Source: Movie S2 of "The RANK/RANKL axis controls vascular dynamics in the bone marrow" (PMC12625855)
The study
The authors use intravital multiphoton microscopy of skull bone (calvaria) in living, anaesthetised mice to study bone marrow blood vessels and the cells around them, and test what the cytokine RANKL does there.

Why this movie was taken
It compares two LysM-EGFP mice, side by side. Left panel, "Control": not treated with RANKL. Right panel, "RANKL": given soluble RANKL by intraperitoneal injection (in the matching figure, 1 mg/kg, 24 h apart for 2 days, analysed 24 h later), used as an osteoporosis model. Green: EGFP under the lysozyme M promoter, marking neutrophils and monocyte/macrophage lineage cells. Red: injected Alexa Fluor 594 isolectin IB4, marking blood vessel walls. Printed labels mark "Bone marrow cavity" and "Blood vessel" in each panel; each also has an open arrow, not explained in the caption. The printed clock runs from 0 to 190 s; playback is 30×. The printed scale bar reads 20 µm (the caption says 10 µm).

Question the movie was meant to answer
How do the green cells behave in relation to the vessel walls, and does this differ between the control and RANKL-treated mice?

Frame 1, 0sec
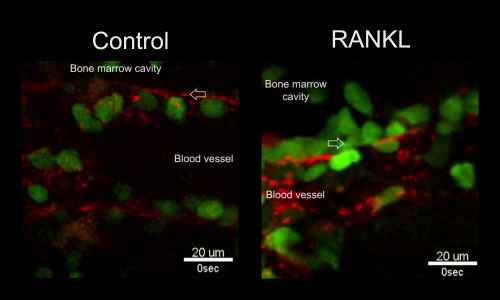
Marrow sinusoids are wide, thin-walled vessels through which blood cells pass between the marrow, where they are made, and the circulation. Their endothelium, outlined here by isolectin IB4, is the barrier a myeloid cell must cross, normally by squeezing through or between endothelial cells. LysM-EGFP marks neutrophils and monocyte/macrophage-lineage cells together, so brightness alone cannot identify them. RANKL drives monocyte-lineage cells to become osteoclasts; the experiment asks whether it also changes how myeloid cells deal with the vessel wall.

In the control mouse, the endothelium forms thin, nearly continuous borders about 45-50 µm apart. Mostly rounded myeloid cells sit just inside the upper border and near the lower one, probably held by adhesion, though one frame cannot separate sticking from slow rolling. Their width of roughly 10 µm suits the printed scale bar.

In the RANKL mouse, myeloid cells crowd the marrow side of the wall, many elongated or tapered. At the arrow they occupy a break in the lectin line, with a very bright cell just on the luminal side. This could be a crossing site, but cells overlapping in depth or patchy lectin labelling could look the same. Whether any cell crosses, and in which direction, needs the following frames.

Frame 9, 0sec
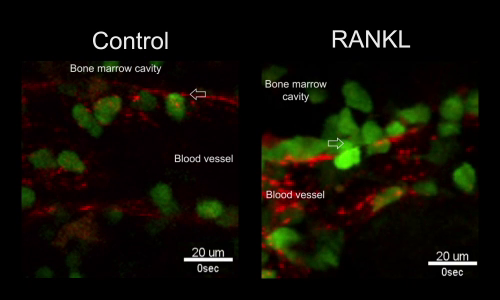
Myeloid cells in the control sinusoid are sorting into held and moving ones. Several near the upper endothelium keep their places, as expected of cells held by adhesion, whereas their downstream neighbour slides along the wall and leaves the field. The arrowed cell is not quite still: it shifts about 1 µm toward the endothelium, so that its front now reaches the lectin line. Near the lower border, one cell travels roughly 15 µm along the wall to reach a slower neighbour. Although the printed clock, which steps every 10 s, still reads zero, its stepping puts this frame about 8 s in, so the cell moves at nearly 2 µm/s. That fits slow rolling under flow better than crawling.

In the RANKL mouse, the marrow-side cells barely move. The very bright cell becomes less elongated and presses a blunt edge toward the break in the lectin line, but its body stays luminal, so this is contact or shape change, not demonstrated crossing. A luminal cell behind it disappears, probably carried off or out of focus, and another appears along the opposite wall.

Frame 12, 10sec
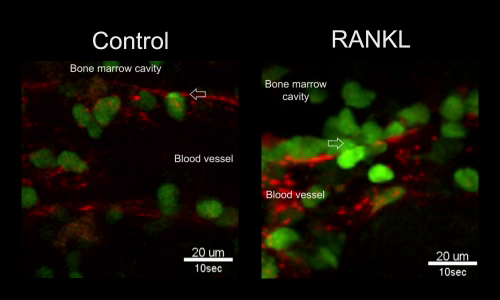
The RANKL-treated sinusoid is showing two kinds of myeloid behaviour at once: slow shape change at the wall and fast traffic in the lumen. The very bright cell at the break in the lectin line stays attached, but over 10 s it stretches a blunt process a few micrometres along the endothelium, reversing its earlier rounding. Such stretching suggests an active, probably actin-driven protrusion, though flow could also pull an attached cell out of shape. Its body remains luminal, so crossing is still unproven. A second, equally bright cell appears about 13 µm away in the lumen. With no visible path from the wall, it was probably delivered by blood or entered the focal plane. One cell by the opposite wall vanishes, while a marrow cell puts out a lobe, as a crawling leukocyte would.

In the control, where only about 3 s have passed, most wall cells hold position. The arrowed one has a brighter wall-facing edge that now just overlaps the lectin line. The cell that had been travelling along the lower border slows to about 2-3 µm in this time, nearly 1 µm/s, which still fits rolling on short-lived contacts better than crawling.

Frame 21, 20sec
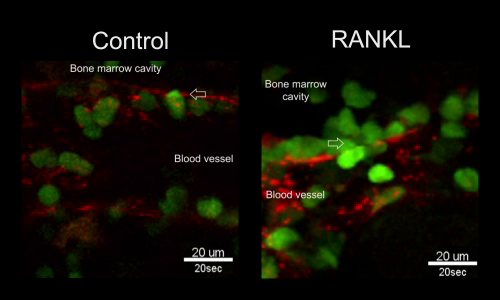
The control sinusoid is letting some myeloid cells travel over its endothelium while others stay anchored. A round cell near the lower border advances steadily by about 9 µm in about 9 s. At close to 1 µm/s, this is faster than typical leukocyte crawling and fits slow rolling, in which short-lived bonds, usually to selectins, form and break under flow. Along the upper wall, another cell seems to slip past the arrowed one and end up just beyond it. The arrowed cell is not dislodged, so it looks firmly adherent, and it keeps working toward the marrow: its bright front now reaches 1-1.5 µm past the lectin line. That is small enough to be blur or overlap in depth, but it could be the first probing of the wall. A mid-vessel cell lengthens slightly in the direction of travel, perhaps pulled by flow against its attachment.

The RANKL panel still shows the same image as at 10 s, so it cannot show whether either very bright cell has stayed put.

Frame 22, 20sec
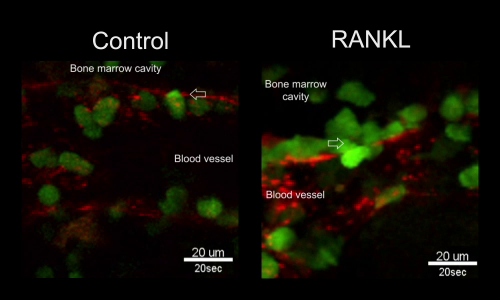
In the RANKL mouse, one myeloid cell has come and gone while its equally bright neighbour holds on at the wall. The second very bright luminal cell, present 10 s earlier, has left no bright trace nearby. Its compact shape, without a motion streak, suggests that it was moving slowly or briefly attached when imaged and was then swept off, although a move out of the focal plane would look the same.

The cell at the lectin gap stays luminal but shifts its bulk about 1-2 µm along the endothelium, its narrower end against the wall. This fits slow crawling or probing on adhesive contacts; no part of it can be traced across the wall. A marrow cell draws in its lobe and lengthens, as a motile leukocyte would.

The control cells look identical, but that panel has not refreshed, so their stillness is not new evidence of firm adhesion.

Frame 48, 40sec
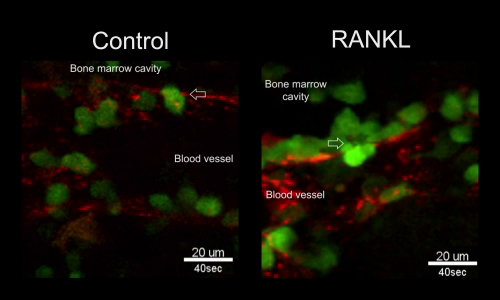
The control sinusoid is trafficking myeloid cells at several speeds while its arrowed cell begins to work into the wall. Over about 25 s that cell's front advances from roughly 1.5 to 2.5 µm past the lectin line, the share of the cell beyond it grows from about a tenth to a quarter, and its luminal end draws up by about 1 µm. This looks like the start of diapedesis toward the marrow, although a cell overlapping the wall in depth could look similar. A very bright cell appears mid-lumen once and is gone at the next sampling, as expected of a freely flowing cell. The cell that slipped past the arrowed one rolls on about 12 µm and leaves the field. Along the lower border, two overlapping cells separate, one extending and moving about 4-5 µm upstream, against the traffic. Flow cannot push a cell that way, so this is probably active crawling, typically integrin-based in leukocytes.

In the RANKL mouse, the bright cell at the lectin gap rounds up, then becomes two-lobed, its smaller lobe extending along the wall. It may be probing the endothelium, although a dim neighbour overlapping it could contribute. Marrow cells touch it from across the gap, but its bulk remains luminal: 20 s of remodelling and no demonstrated passage.

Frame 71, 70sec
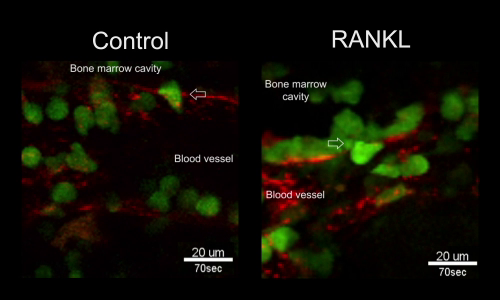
The arrowed control cell is continuing into the endothelium and is now a good candidate for diapedesis. Over a little more than 20 s it changes from an oval into a wedge, and nearly half of it now lies past the lectin line, its broad end reaching 4-5 µm toward the marrow while a tapered tail stays in the lumen. A leukocyte pushing its front through endothelium would look like this, but a cell overlapping the wall in depth could too. Meanwhile new round cells enter from upstream, while a lower-border cell creeps about 3 µm in the same time, slow enough for crawling.

In the RANKL mouse, the bright cell draws its smaller lobe into a taper, then spreads a broad edge against the endothelium. Its bulk moves about 3 µm along the lectin gap, and the taper's tip touches lectin at the gap's far edge, as if the cell were crawling across the mouth of the opening. Most of it remains luminal, so crawling still explains it better than crossing. At 60 s, a tapered and a rounded body lie together mid-lumen, in that one image. They are probably flow-delivered cells, transiently held by each other or by wall outside this plane.

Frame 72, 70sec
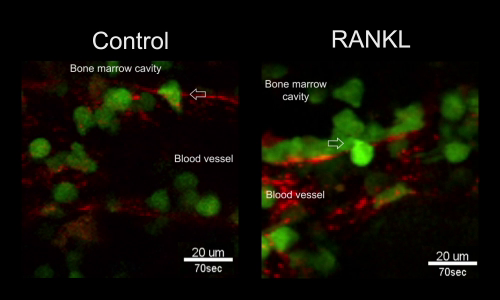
In the RANKL mouse, the very bright myeloid cell withdraws its taper along the endothelium and rounds up, now with a narrow peak reaching into the lectin gap, where it meets marrow-side signal. Lectin borders the gap on both sides, so a neck passing through an opening is again plausible; my preference for luminal crawling looks premature. The neck could be a front entering the wall or a rear leaving the marrow, or just overlap with a marrow cell.

The mid-lumen pair is gone, and farther along the lumen a round cell appears with two thin strands beside it. One is not its own: it is the process of a dim resident cell that has lain there since the start, so the round cell has simply come to rest over it. The second strand is new. It could be a membrane tether, which rolling neutrophils elsewhere pull out to lengths of 2-30 µm [PMC4928115], or a streak from motion during scanning.

In the control, the arrowed cell keeps its wedge across the lectin line, with about half of it now beyond. Around it, a bright round cell arrives at the upper wall and another shifts about 5 µm in 3 s near the lower border, while its neighbours stay attached.

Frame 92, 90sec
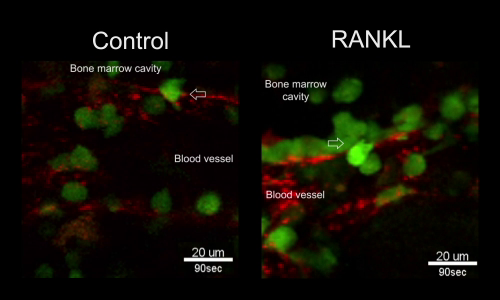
The arrowed control cell now looks more like a leukocyte crossing the endothelium: about two thirds of its body lies beyond the lectin line toward the marrow, up from half 20 s earlier, while its luminal tail shortens by about 3 µm. Drawing in the rear behind an advancing front fits diapedesis from blood to marrow, but overlap in depth remains possible. Nearby, one round cell travels along the upper wall and apparently past it, and a dim cell that had been held just upstream comes loose and slides toward it. Another moves about 13 µm, pauses against adherent cells for several seconds, then disappears, as if caught briefly by weak bonds.

In the RANKL mouse, the bright cell loses its narrow peak and spreads pointed lobes along the wall, its bulk still luminal. This favours probing over steady passage. A dimmer luminal cell shifts toward it and ends up touching it. The round cell farther along has probably moved about 17 µm in the same direction, leaving the dim resident cell's process in place behind it; its own strand is gone, so that link was short-lived or only a motion streak. Two marrow cells round up in place.

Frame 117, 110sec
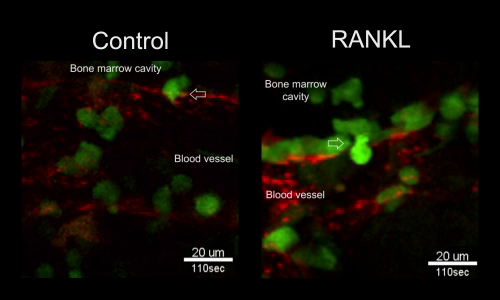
The very bright myeloid cell in the RANKL mouse now looks like a leukocyte partway through the endothelium. Over 20 s its pointed lobes merge into a small head beyond the lectin gap, joined by a neck about 4 µm wide to a round body still in the lumen. An hourglass is expected when a cell squeezes through a narrow opening. The head is much brighter than the marrow cells it meets, so it probably belongs to this cell, and its growth favours blood-to-marrow movement, correcting my "probing" reading. It could still retract. Its dim luminal neighbour disappears, and nearby marrow cells reshape. The round luminal cell moves about 5 µm toward the opposite wall, while the dim resident cell's process stays where it was.

In the control, the arrowed cell shifts farther marrowward, with about four fifths of it now past the lectin line and only a short tail in the lumen, consistent with slower diapedesis. The dim cell that had come loose upstream slides beneath it and on along the wall without dislodging it. A lower-border cell travels roughly 13 µm in about 25 s, near 0.5 µm/s, consistent with very slow rolling or fast crawling, and another arrives nearby.

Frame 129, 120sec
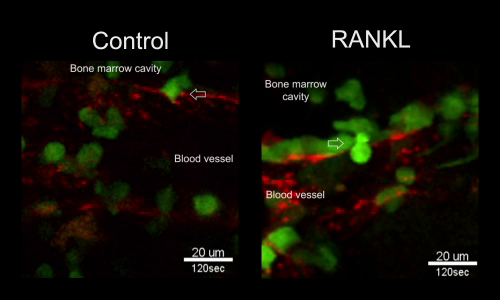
The bright cell in the RANKL mouse keeps its hourglass shape for another 10 s, strengthening the case that it is squeezing through a real opening. Its head beyond the lectin gap becomes rounder and more distinct while most of its body stays luminal. The neck barely moves, as expected if the nucleus, which limits leukocyte passage elsewhere, has yet to pass, though no nuclear label shows this. The marrow cell it meets flattens. Farther along the lumen, a new, brighter strand over 15 µm long appears beside the dim resident cell's process, with no cell clearly attached; it could be a membrane tether or a flow-stretched cell. Another bright cell arrives beside the one at the opposite wall.

In the control, a round cell enters from upstream and advances about 9 µm in 6 s toward an adherent neighbour, roughly 1.5 µm/s, consistent with slow rolling. Another slides against the bright lower-border cell, then vanishes, and a pair near the upper wall appears only briefly, probably carried by flow. The arrowed cell still straddles the lectin line, with little further progress.

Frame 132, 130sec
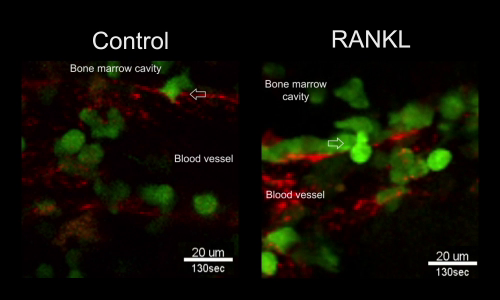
The RANKL sinusoid abruptly gathers myeloid cells in its lumen, while the cell in the wall opening makes little headway. Within one 10 s step, a very bright round cell and at least two dimmer ones appear touching each other, forming a group about 25 µm long that meets the round cell already held near the opposite wall. Blood flow probably delivered them, and the resident cell may have caught them, as adherent leukocytes do elsewhere. Entry from another focal plane is also possible. The long bright strand is gone as the group arrives, so it was a short-lived tether or a stretched cell in transit, whereas the dim resident cell's process is only partly hidden behind the newcomers.

The hourglass cell's head becomes slightly slimmer, but its luminal body does not visibly shrink, so passage appears paused, perhaps at the nucleus.

In the control, where about 3 s have passed, an upstream cell moves about 9 µm to touch an adherent neighbour, near 3 µm/s and still consistent with rolling, and a brighter cell arrives at the lower border. The arrowed cell still straddles the endothelium.

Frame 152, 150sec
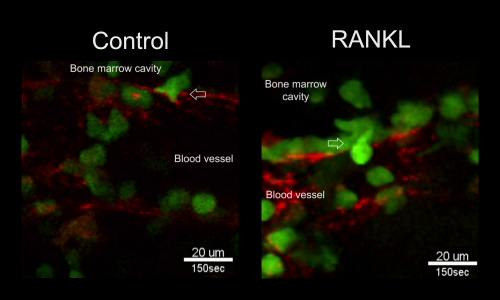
The cell in the wall opening of the RANKL mouse is reshaping its marrow-side front rather than pulling its body through. By 150 s its rounded head has become a narrow, slanted process about as far past the lectin gap as before, blending with marrow-cell signal, while the round luminal body keeps its size and place. The front may be steering around a marrow cell or beginning to withdraw; either way, passage remains incomplete.

The luminal group was short-lived. By 140 s its cells have been replaced by, or rearranged into, separate round cells, one touching the crossing cell; 10 s later that contact is lost and the very bright round cell is no longer in place. Weak adhesion under flow would explain this, so my idea that the resident cell caught them holds only for brief contacts. The dim resident cell's process is in full view again, unmoved by the passing group.

In the control, one cell moves about 4 µm, then vanishes, and a lower-border cell rolls or crawls about 7 µm to a held neighbour. A new cell reaches the upper wall beside the arrowed cell, which still straddles the endothelium.

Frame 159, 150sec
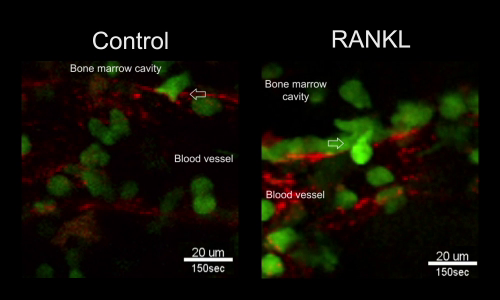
The control endothelium keeps one myeloid cell in place while another rolls past it. The cell that had just reached the upper wall advances about 9 µm to touch the arrowed cell, then slips along its luminal face and ends beyond it, about 29 µm downstream in all. This fits selectin-type rolling, with bonds too brief to hold it there. The arrowed cell is not dislodged, and during contact a thin lectin-positive edge separates the two. Endothelium may therefore already cover much of the arrowed cell, supporting a late stage of crossing or a cell lodged beneath the wall; depth overlap remains possible.

At the lower border, a dim cell moves about 12 µm onto the lumen-facing side of the bright held cell, which may briefly catch it or just obstruct it. Another enters upstream and travels roughly 8 µm.

The RANKL panel is unchanged and probably not refreshed, so it adds nothing about the stalled hourglass cell.

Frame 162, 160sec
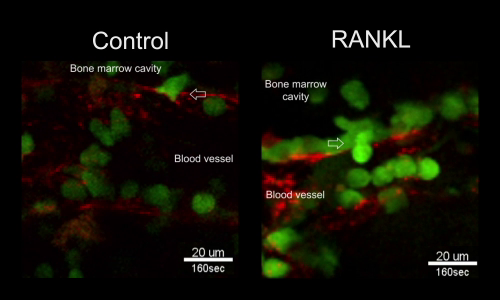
The arrested cell in the RANKL mouse is pushing more of itself into the wall opening. Within 10 s its slanted front swells into a broad, bright lobe beyond the lectin gap, while the luminal body becomes slightly smaller and the waist stays put. Such a paired gain and loss suggests cytoplasm moving from blood to marrow, so the narrow process was probably reshaping rather than the start of withdrawal. Most of the bright body remains luminal, and tilting in depth could mimic part of the change.

Four myeloid cells now line up in contact along the lumen, one very bright, where one cell sat before. Flow probably delivered the newcomers; cells already slowed there may be obstructing them. The queue does not reach the crossing cell.

In the control, where about 3 s have passed, the dim cell has left its held neighbour, so that contact was brief. The cell that passed the arrowed one drops from about 3 µm/s to little more than 1 µm/s, another moves roughly 5 µm to touch an adherent neighbour, and the arrowed cell is unchanged.

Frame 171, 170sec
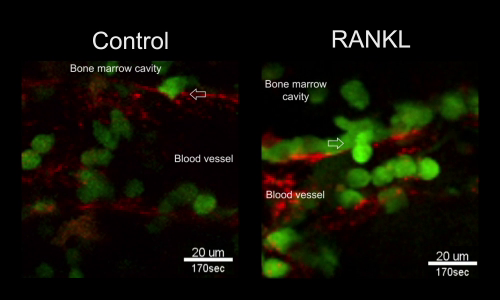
The control sinusoid is carrying myeloid cells at clearly different speeds. Two cells in contact enter from upstream; the leader advances about 7 µm in 10 s, consistent with slow rolling. A spindle-shaped cell about 25 µm long appears briefly in the lumen beneath the arrowed cell and is gone by 170 s. It was probably in fast flow, stretched by shear or drawn out by its own motion during scanning. The cell that had slowed beyond the arrowed one leaves downstream, so its arrest was temporary.

Near the lower border, a round cell lengthens as its front moves to the bright held cell, trailing a dim rear. This suggests flow pulling against a lingering rear attachment, though active crawling could look similar. The arrowed cell's luminal point shortens and a dim lobe lies farther along its marrow side, modestly favouring continued diapedesis.

The RANKL image is identical despite its advancing clock, so it cannot show whether the crossing cell or queue has stalled.

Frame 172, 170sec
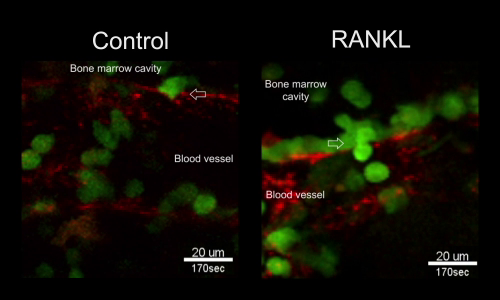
The crossing cell in the RANKL mouse now has roughly as much of its bright body on the marrow side as in the lumen. The lobe beyond the lectin gap grows into a broad, rounded head about 8 µm wide, while the luminal part shrinks by about a fifth and the waist stays at the wall. This continued transfer supports blood-to-marrow diapedesis and argues against a lasting stall. The nucleus may be starting to pass, but no nuclear label shows it, and the rear has not left the vessel.

The four-cell queue disperses, leaving one bright oval cell and a dimmer one in the lumen, so the queue was only a brief hold-up, probably cleared by flow. A cell beside the opposite wall also disappears, while its neighbour stays. The bright oval cell lies near the crossing cell without touching it, so it cannot be called a follower.

The control panel is unchanged and probably not refreshed, so it adds nothing about its arrowed cell.

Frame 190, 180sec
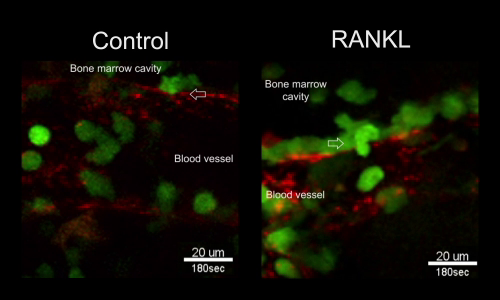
Both marked myeloid cells now look close to finishing passage into the marrow. In the RANKL mouse, most of the bright cell lies beyond the lectin gap, while its formerly round luminal body shrinks to a stub about 5 µm wide. A bulky head with a narrowing rear suggests the nucleus has largely passed and the tail is contracting, though no nuclear label shows this. The dim luminal cell nearby disappears, and the bright oval one lengthens and shifts about 4 µm away from the crossing site, further evidence against following.

In the control, the arrowed cell withdraws its luminal point, and a lectin line runs beneath it, favouring near-complete diapedesis over lodging at the wall. So crossing is not unique to RANKL treatment. Elsewhere, the paired leader leaves its held partner, advances about 17 µm and slows on touching adherent cells. A very bright round cell enters behind it and slows, consistent with rolling. The cell stretched toward the bright lower-border cell slides onto its luminal side, then leaves.

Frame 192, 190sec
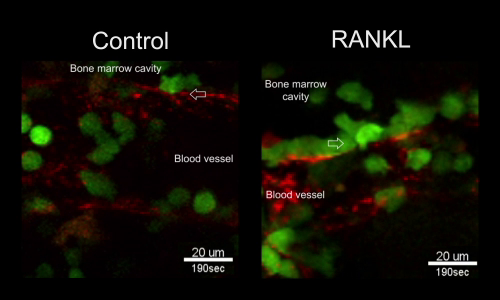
The bright myeloid cell in the RANKL mouse has all but completed diapedesis from blood to marrow. Its luminal stub shrinks to a dim nub 2-3 µm long that now lies within the lectin gap rather than in the lumen, while the body gathers into a compact form about 11 µm long beyond the lectin line, as expected when a contracting rear follows the bulk through. The head took about 50 s to establish itself, then most of the body passed in the last 30 s. This fits a slow, probably nucleus-limited step followed by quick release. The tail has not visibly detached.

The bright oval cell is no longer identifiable; dimmer cells occupy the lumen, consistent with continuing traffic.

In the control, the arrowed cell stays marrow-side above a lectin line, so its crossing also looks near-complete. The very bright round cell has almost stopped, another enters behind it, and a lower-border cell moves about 5 µm toward the held one.

One probable crossing per mouse shows similar direction, but cannot establish whether RANKL changes crossing frequency or speed.

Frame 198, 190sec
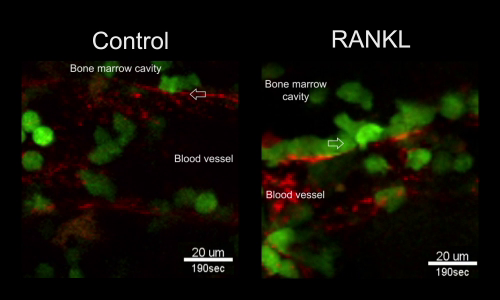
The control endothelium is still slowing passing myeloid cells and letting them go. The round cell that had rolled up to the adherent cluster is no longer distinct; a dimmer, tapered body lies closer in among its members. It either detached into the flow or flattened against its neighbours, so that contact was probably brief, as weak bonds would allow. Upstream, over about 6 s, the very bright cell creeps only about 1 µm while the cell behind it comes into view and touches it, and a third edges in, so slow rollers are bunching along the vessel. Near the lower border, a dim cell closes about 3 µm onto the held one in the same time.

The arrowed control cell stays on the marrow side above a continuous lectin line, supporting near-complete crossing, though depth overlap is not excluded. The RANKL panel is unchanged and probably not refreshed, so final release of the crossing cell's tail remains unseen.

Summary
Marrow sinusoids let myeloid cells slow down, roll, adhere and, at certain sites, squeeze through the endothelium. In both mice, most luminal LysM-EGFP cells only pass by or stay briefly, while a few hold to the wall. Control rollers travel at roughly 0.5-3 µm/s. In the control, the arrowed cell crosses gradually: its front is about 1.5 µm past the lectin line by 20 s, about a quarter of it lies beyond at 48 s, half at 70 s and four fifths at 115 s. It then nearly halts until about 160 s, withdraws its luminal tail and lies on the marrow side at 190 s.

In the RANKL mouse, the very bright cell crawls about 7 µm along a lectin gap in the first 60 s and remodels there to about 90 s. It forms an hourglass by 110 s, keeps its luminal body almost unchanged to 150 s, then transfers it between 160 and 190 s, leaving a small nub in the gap. Both changes fit blood-to-marrow diapedesis, although overlap in depth is not excluded, especially in the control. Around them, cells roll, queue (RANKL, 160 s) and disperse.

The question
The movie answers partly. It shows myeloid cells adhering and probably crossing from blood into marrow in both mice: control at 20, 70, 120 and 190 s; RANKL at 40, 120, 160 and 190 s. Crossing is therefore not unique to RANKL; in normal mice, aged neutrophils are known to return to marrow [PMC6767022]. The visible difference is that myeloid cells crowd the marrow side of the RANKL vessel from 0 s, whereas the narrow strip of marrow visible above the control wall is almost empty of them at first. The RANKL cell also shows a clearer narrow waist. Rolling speeds cannot be compared, because the control image renews about every 3 s and the RANKL image only every 10 s. With one field and one probable crossing per mouse, and possibly different vessel regions, I cannot say whether RANKL changes crossing frequency, speed or direction. EGFP does not separate neutrophils from monocytes.

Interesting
1. The RANKL cell crosses at a lectin gap present at 0 s, beside marrow-side myeloid cells. Those cells may mark or help make a preferred entry site into the marrow. Confidence is low to moderate, because lectin labelling is patchy. Test: image junctions (VE-cadherin) in 3D, map repeated crossings, and deplete macrophages.

2. Passage is uneven: in RANKL about 40 s as an hourglass, then the luminal body within 30 s; in the control about 40 s nearly halted with a short tail left. The nucleus may limit the RANKL pause and tail release the control one. I am fairly sure of the timing, unsure of the cause. Test: label nuclei, image faster z-stacks, inhibit myosin II, and stiffen nuclei by adding lamin A, since neutrophils have almost no lamin A/C to remove [PMC6250837].

3. The control lectin line shows no obvious break before or after the crossing, whereas the RANKL gap stays incompletely lined throughout. The control cell may have used a small, quickly closed pore and the RANKL cell an existing opening. Confidence is low. Test: film longer after tail release, measure gap closure and tracer leakage across many vessels, and compare treatments.

